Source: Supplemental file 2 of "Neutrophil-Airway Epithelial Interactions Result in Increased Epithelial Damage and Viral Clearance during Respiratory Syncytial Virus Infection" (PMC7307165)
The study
The authors grow primary human nasal epithelial cells from healthy adult donors at an air-liquid interface until they are ciliated, infect them with GFP-tagged respiratory syncytial virus (RSV A2) or mock infect them for 24 or 72 h, then add purified human blood neutrophils to the apical side for 1 or 4 h. They examine the epithelium, the cilia, the virus and the neutrophils.

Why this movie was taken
It is one of eight representative slow-motion videos (supplemental files 1 to 8) of ciliary beating in these cultures. The caption and frames do not say which condition file 2 shows: mock or RSV, 24 or 72 h, with or without neutrophils are all possible. It is a single greyscale transmitted-light view with no fluorescent marker, label, clock or scale bar. The methods give a 20x objective, 37°C and recording at 198 frames per second (about 5 ms per frame); whether this 21-frame file keeps every recorded frame is not stated.

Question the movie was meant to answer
Where in the field are cilia moving, and what is their beat like?

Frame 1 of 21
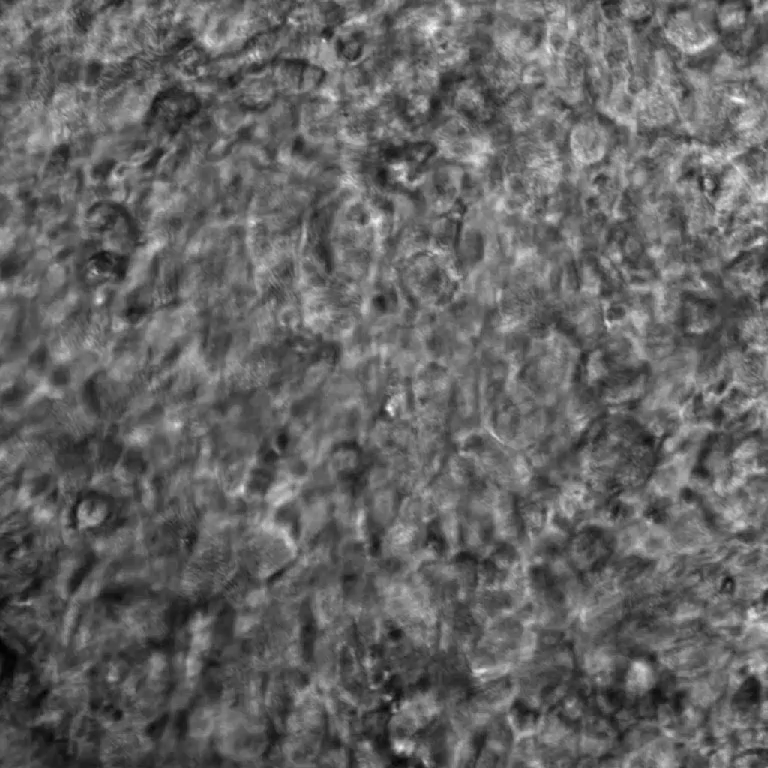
This is a human nasal epithelium rebuilt at an air-liquid interface: ciliated cells and mucus-secreting cells facing the air, with basal cells beneath to replace them. Each mature ciliated cell carries a couple of hundred motile cilia. Dynein motors burn ATP to slide the microtubule doublets of each axoneme, and the sliding becomes a bend: a fast effective stroke, then a slower recovery stroke, which together move mucus. Healthy nasal cilia near 37°C typically beat about 10 to 15 times per second, so if every recorded frame is kept, these 21 frames span roughly 0.1 s, about one beat. RSV infects mainly ciliated cells, and neutrophils can damage or shed epithelium, so the experiment asks whether beating survives either challenge.

Here the apical surface is crowded and uneven, its contrast coming from refraction by unstained cells. Fine, roughly parallel streaks, clearest toward the lower right of the epithelium shown in the close-up, are probably cilia lying across the focal plane. The scattered rounded bodies could be bulging or shed epithelial cells, secretory cells, or neutrophils; shape alone cannot decide, and rounding does not prove infection. One frame cannot show beating, so which patches are active remains open.

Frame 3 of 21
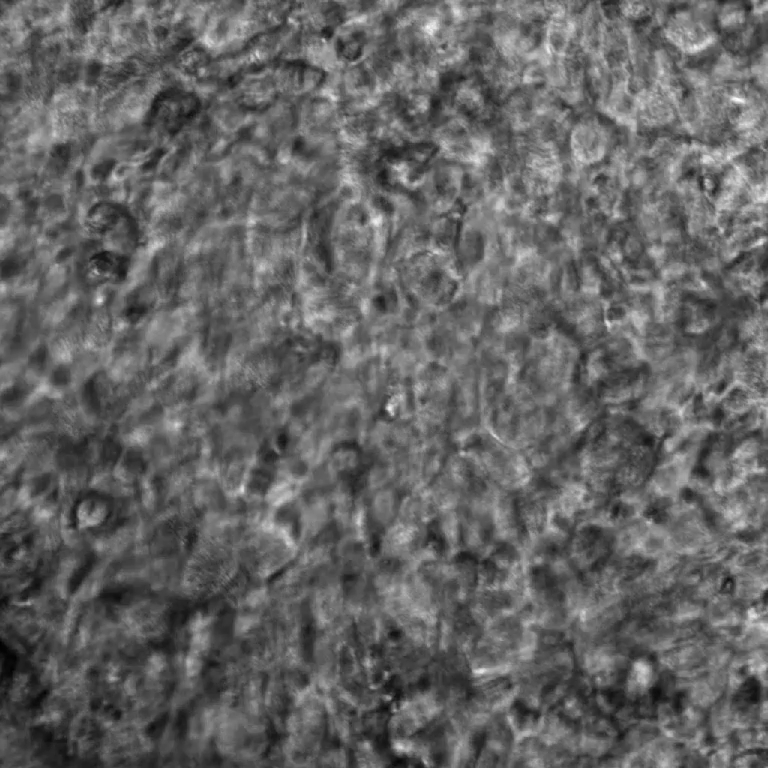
Ciliated cells are probably already beating. Within two frame steps (about 10 ms if every frame is kept, roughly a tenth of a typical beat), fine oblique streaks in the patch left of the large oval cell outline fade, and nearly horizontal streaks stand out just below that outline. Nearby rounded bodies and cell borders hold still, so stage drift or tissue movement is a poor explanation. Dynein-driven bending, which tilts cilia and carries them through the focal plane, fits better and supports reading these streaks as cilia, though compression may blur the finest detail.

Similar fine striping sharpens beside a round cell further up the epithelium, so motion is not confined to one patch. The rounded bodies show no movement of their own, but neutrophils crawl micrometres per minute, so stillness over milliseconds cannot identify them. Stroke direction, coordination between cells and beat frequency need more of the cycle.

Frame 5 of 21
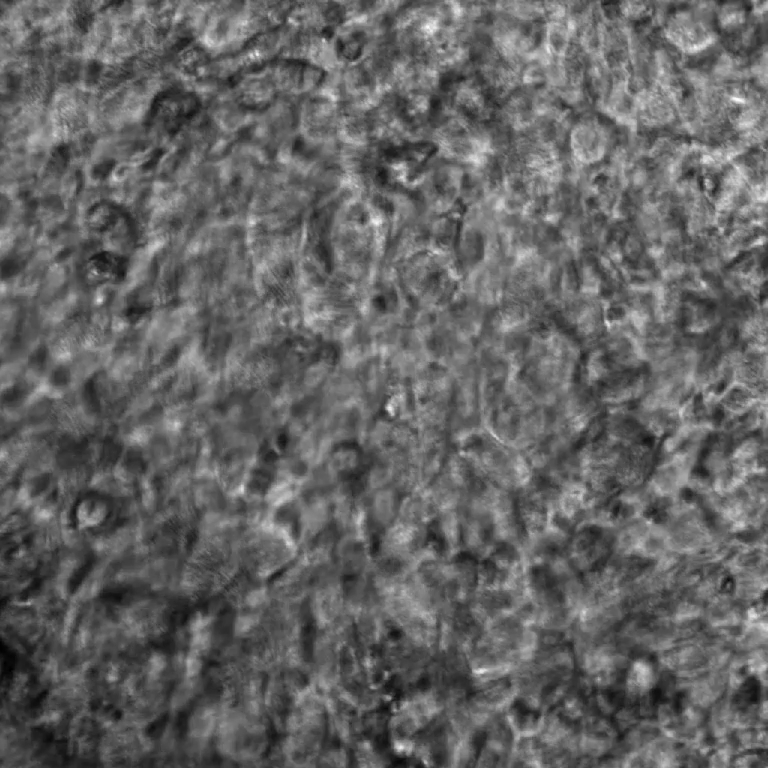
The ciliated cell left of the large oval cell brings its cilia back into view: the oblique streaks that had faded return by the next frame and are sharper now. The return is not confined to this tuft. Across the moving patches, the pattern now resembles frame 1 more than it resembles frame 3, as expected if many cilia have come round to a similar point in their stroke. Four steps at 5 ms would mean 50 beats per second, far above the 3 to 18 Hz recorded for human respiratory cilia [PMC3607980]. Recorded frames have therefore probably been dropped and this may be close to a full beat; crossing focus twice per stroke is the main alternative.

The nearly horizontal streaks below the oval cell persist, while striping beside the round cell further up softens. Patches therefore change at different moments, as expected if cells beat out of phase, though this does not yet show a travelling metachronal wave. One curved, rounded body to the left keeps its place but its dark rim weakens, perhaps because nearby cilia rock it or sweep across it.

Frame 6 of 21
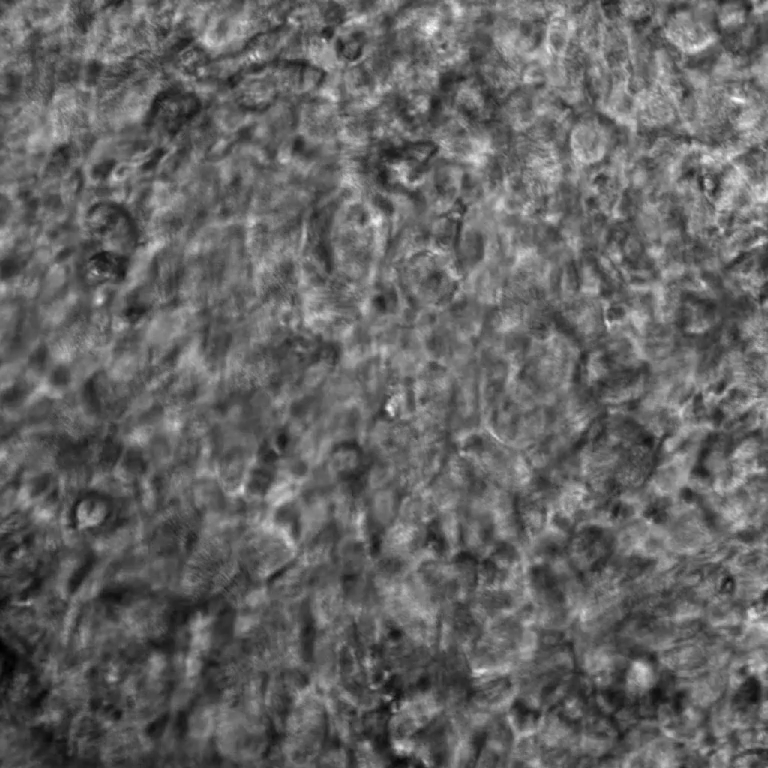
The ciliated cell left of the large oval cell is carrying its cilia on through the stroke: the oblique streaks that were sharp one frame ago are already faint and finer. At about 5 ms per frame, if none were dropped, this tuft holds any one in-focus posture only briefly, as expected when dynein-driven bends sweep cilia through the focal plane. A second fading still does not give a beat frequency.

The nearly horizontal streaks below the oval cell persist with slightly altered spacing, so neighbouring tufts remain at different points in their cycles. A fan of fine streaks further down the epithelium, above the dark fold, also stands out, probably another active tuft.

The rounded body at the left regains its dark rim without changing place. That quick recovery favours cilia rocking it or passing over it, rather than a lasting change in the cell, and still does not identify it.

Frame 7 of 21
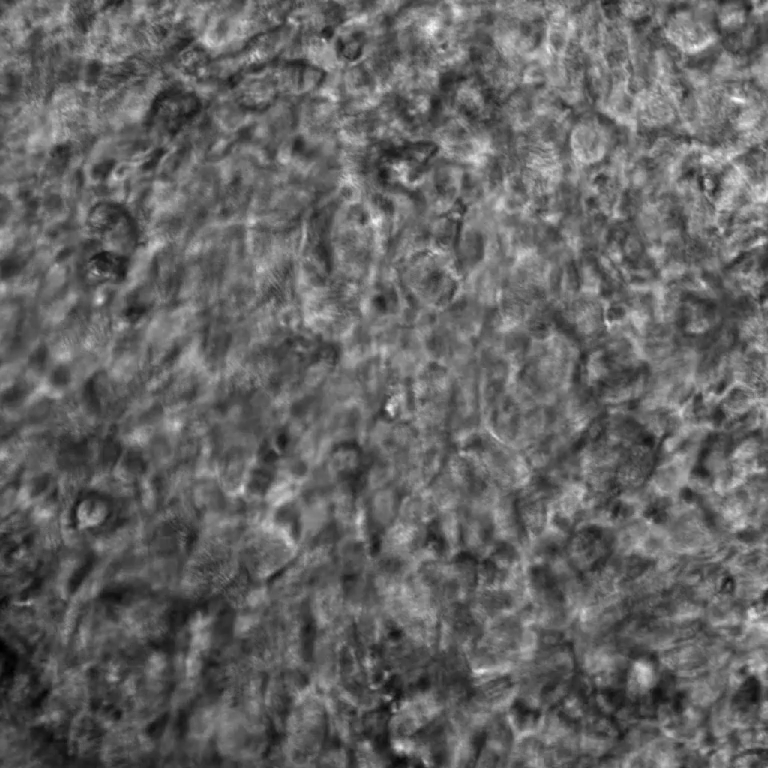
Several ciliated tufts move on through their strokes within one frame step. Cilia beside the round cell further up the epithelium come back into focus as distinct, nearly horizontal striping, while the fan above the dark fold softens. Left of the large oval cell, the oblique streaks sharpen again. These opposite changes argue against a whole-field focus shift and support separate tufts being at different points in their cycles, but do not establish a metachronal wave.

In the lower-right epithelium, short streaks beneath a bright cell edge become clearer as the broader streaks nearby soften and rearrange, probably because dynein-driven bending is changing cilia tilt. Further up the same side, a small rounded outline gains a bright rim; moving cilia or fluid could be altering its refraction. Most cell bodies and borders hold still, so the fast motion is probably ciliary. The flicker left of the oval cell is becoming regular: its cilia were faint at frames 3 and 6 and each time recovered within a frame or two. One beat about every three frames is a plausible reading, though two fadings are too few to be sure and the real time per frame is not known.

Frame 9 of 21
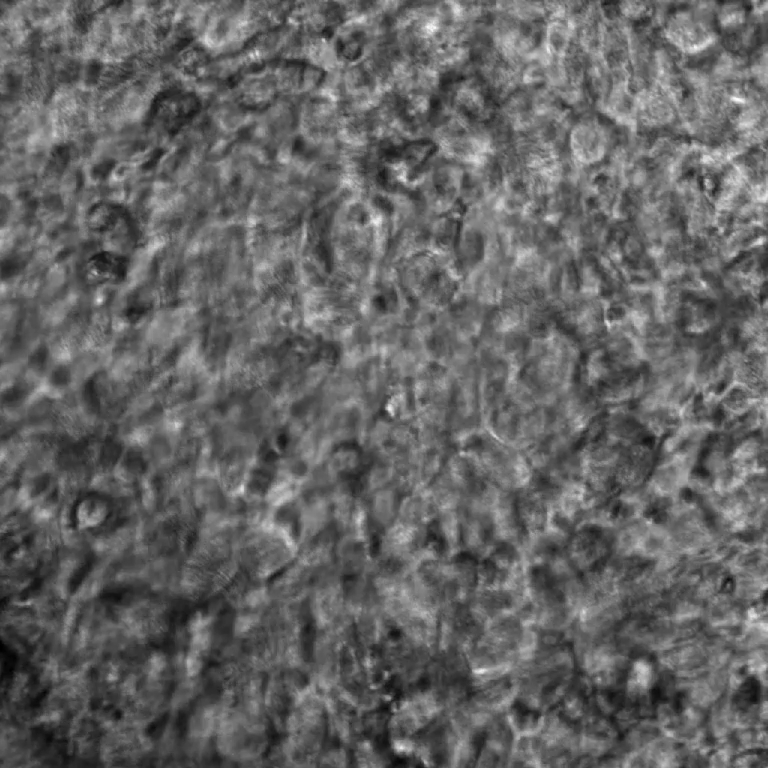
The ciliated cells keep sweeping their cilia through the focal plane, and neighbouring tufts again trade visibility. Left of the large oval cell, the oblique streaks last one more frame and then fade, while the nearly horizontal streaks just below that cell sharpen. The oblique tuft has now faded at frames 3, 6 and 9, a steady three-frame rhythm. At 5 ms per frame that would be about 67 beats per second, far beyond human airway cilia, so kept frames are probably spaced more widely and each cycle is probably one beat. Two focal crossings per beat would also give a regular rhythm, at half that beat rate.

Cilia beside the round cell lose their crisp striping, and the fan above the dark fold resolves into a few distinct oblique streaks. Fine horizontal striping also emerges beside the dark angular body near the top, possibly another active tuft. Most cell borders and rounded bodies stay put, so these changes still favour local ciliary bending over drift. Softer shading shifts in the epithelium to the left could be cilia out of focus or moving fluid.

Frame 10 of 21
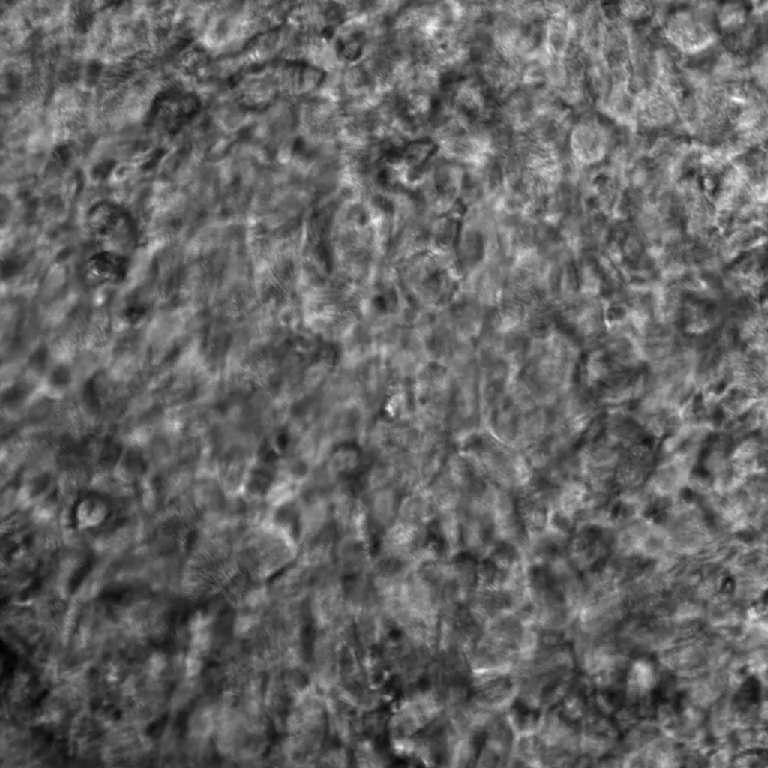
The ciliated cell left of the large oval cell brings cilia back into focus only one frame after they faded, with its oblique streaks now longer and crisper. The nearly horizontal streaks below the oval cell stay visible, so the two groups do not strictly alternate. The oblique cilia have now begun to return at frames 4, 7 and 10. This even spacing fits an axoneme repeating the same stroke about once every three frames better than unrelated rows drifting in and out of focus. The rate in beats per second still depends on how many recorded frames lie between those shown.

The tuft above the dark fold spreads from a few distinct streaks into a fuller fan, probably as more of its cilia reach the focal plane. Fine striping in the epithelium further left blurs, and a narrow curved outline above the paired rounded bodies darkens, possibly as cilia or fluid shift its refraction. The paired bodies stay put, so the motion still looks ciliary, and stroke direction remains unresolved.

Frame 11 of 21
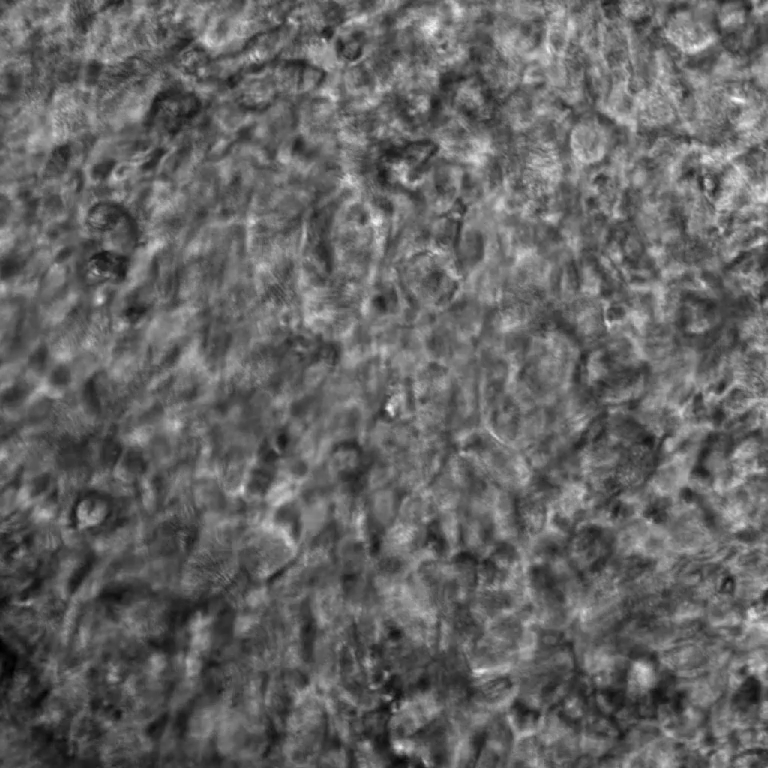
The ciliated cells keep moving out of step. Left of the large oval cell, the oblique cilia remain visible for a second frame but look shorter and less crisp, probably because bending has taken part of their length out of focus. The nearly horizontal streaks just below that cell persist, so both groups are again in view together, which supports separate rows with their own timing.

Above the dark fold the fan softens, while horizontal striping beside the round cell further up becomes more distinct. These opposite changes again point to local ciliary strokes rather than a focus shift.

The upper of the paired rounded bodies now shows a cleaner curved rim with finer texture inside it, although the pair keeps its place. Cilia passing over or beside it are the likeliest cause; cilia of its own are possible, but one frame step cannot show that. Its identity, the stroke direction and the beat frequency remain unresolved.

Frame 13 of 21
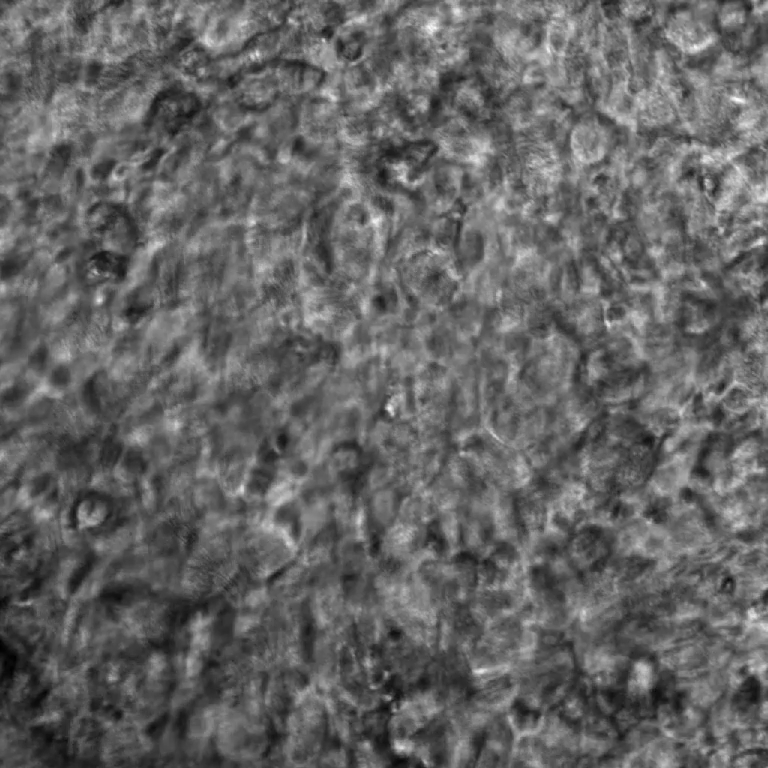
The ciliated cells keep changing posture at an even pace: the moving patches alter by a similar amount in each of the two frame steps, so there is no shared pause in beating and no sign of a repeated frame. Left of the large oval cell, the oblique cilia soften in the first step and become short and faint in the second, again about three frames after their last fading. The nearly horizontal cilia below that cell persist.

The fan above the dark fold opens into distinct radiating streaks by the second step, with a small set of streaks beside it, probably cilia of one or two cells reaching the focal plane. Across the field, the moving patches now resemble those of four frames earlier more than those of two frames earlier, so many cilia are probably returning to a similar posture about once every four frames. The upper paired body loses its crisp curved rim without moving, which again favours cilia changing its refraction over a lasting change in the cell.

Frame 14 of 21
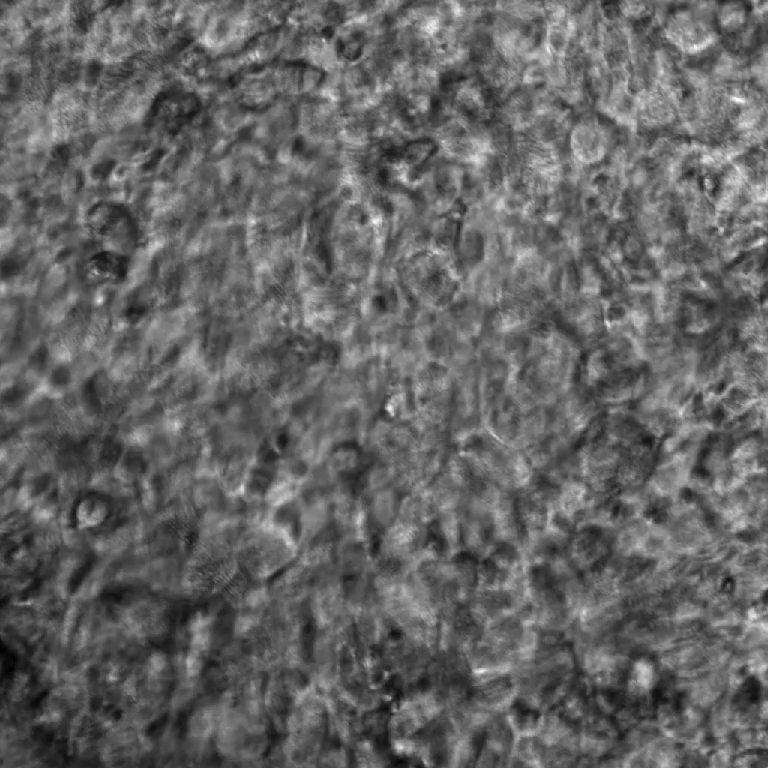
The ciliated cells resume their out-of-step strokes, several tufts changing in one frame step. Beside the dark angular body near the top, cilia come into focus as fine horizontal striping and the body's edge softens, probably because cilia beside it alter its refraction. Horizontal cilia below the large oval cell and beside the round cell also sharpen, while the fan above the dark fold loses its radiating streaks. Left of the oval cell, broad oblique bands give way to finer streaks slightly lower, as if a neighbouring row or another part of the shafts now lies in focus.

Striping beside the round cell was noted as sharpening at frames 3, 7, 11 and now 14. If each return is one beat, typical nasal beating would imply roughly 20 to 30 ms per frame, so this file may skip recorded frames; passing focus several times per beat remains possible. The upper paired body regains its curved rim without moving, again a reversible optical change.

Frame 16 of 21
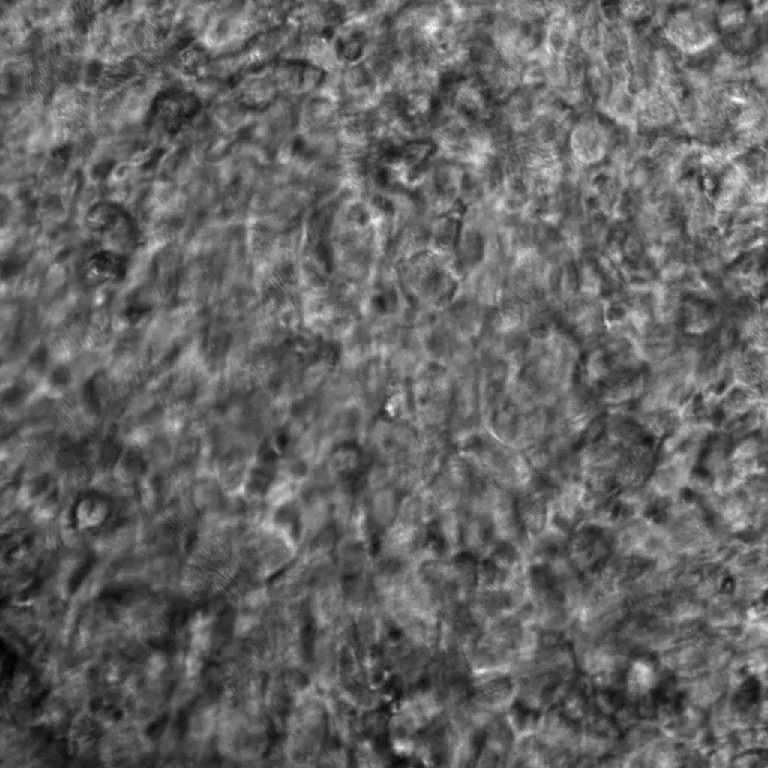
The ciliated cells keep stroking, and the group just below the large oval cell now behaves clearly like moving cilia. Its nearly horizontal streaks, in view through most earlier frames, hold for one more frame and then largely fade. A fixed surface ridge should not vanish while the neighbouring cell border stays sharp, so these shafts have probably bent out of focus. Left of the oval cell, oblique cilia tighten into a few bold streaks as the horizontal group fades. The two groups have also been visible together, so this is no fixed alternation.

Beside the dark angular body, horizontal striping softens and then returns, while the fan above the dark fold regains fine radiating streaks. Most cell bodies, including the paired rounded ones, stay in place. An exception is the bright body in the dark patch near the lower edge of the field: one of its sides bulges outward at this frame, as it did at frames 1, 6 and 11. That repeat suggests cilia beside or on it are rocking it about once every five frames. Several tufts are therefore active and out of step, but stroke direction and beat frequency in real time remain unresolved.

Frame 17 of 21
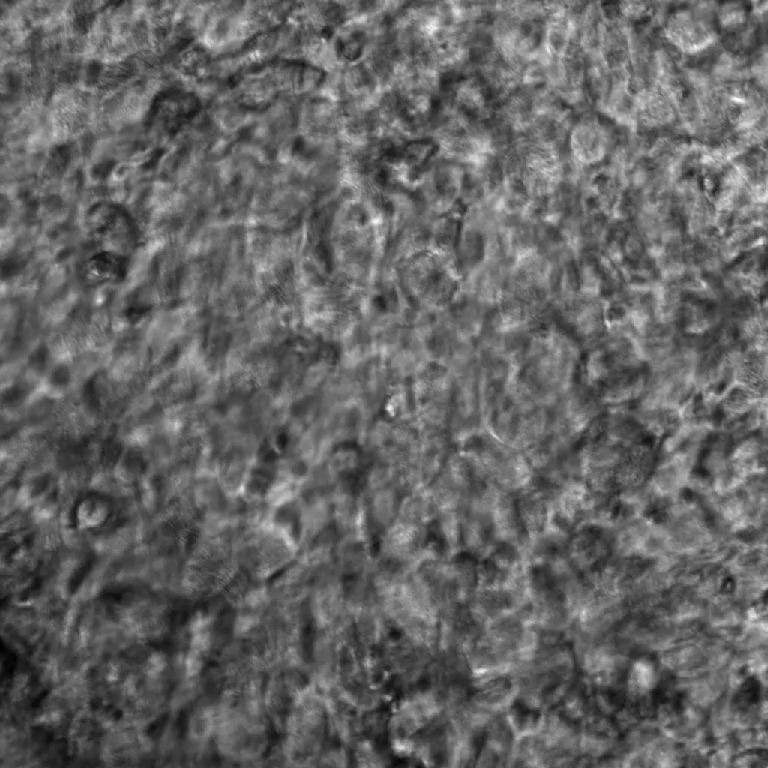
The cilia just below the large oval cell swing back into the focal plane: their nearly horizontal streaks, largely gone one frame ago, are crisp again while the neighbouring cell border holds still. So quick a reversal fits shafts bending away and returning, and rules out lasting loss of that tuft. Across the moving patches, this frame resembles the one four frames earlier more than the one two frames earlier, so the return fits an ongoing cycle in which postures recur after about four frames, probably one beat.

Left of the oval cell, oblique cilia stay in focus but their streaks rearrange slightly lower, so the two groups are again visible together. Beside the dark angular body, the horizontal striping fades, and the fan above the dark fold loses some of its fine streaks. These opposite changes again favour separately timed tufts over a focus shift. The paired rounded bodies keep their place; their identity and the culture's condition remain unknown.

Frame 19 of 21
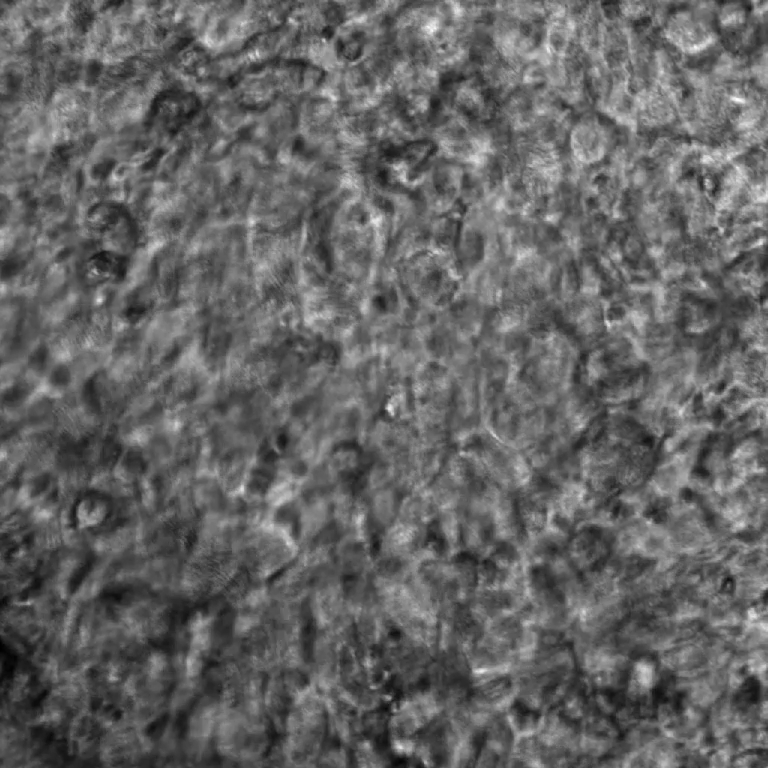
The ciliated cells go on beating out of step, with no sign of a tuft stalling. Left of the large oval cell, the oblique cilia soften first, then come back as longer streaks that reach further up the patch. Dynein-driven bending has probably laid more of each shaft along the focal plane, or brought in a neighbouring row. Beside the dark angular body, horizontal striping re-forms over the same two steps. The cilia just below the oval cell stay visible, only rearranging, and the fan above the dark fold regains fine radiating streaks.

Fine oblique striping also stands out in the epithelium on the left, below the paired rounded bodies and above the isolated bright round body. It is faint, but probably marks cilia in an area that earlier showed mostly soft shading changes, so activity may extend further than the obvious tufts. Most rounded bodies and cell borders hold still. The oblique cilia left of the oval cell have come back about every three frames, whereas patterns in other tufts recur after nearer four. Neighbouring cells therefore probably beat at somewhat different rates and cannot stay locked in phase. Stroke direction still cannot be read.

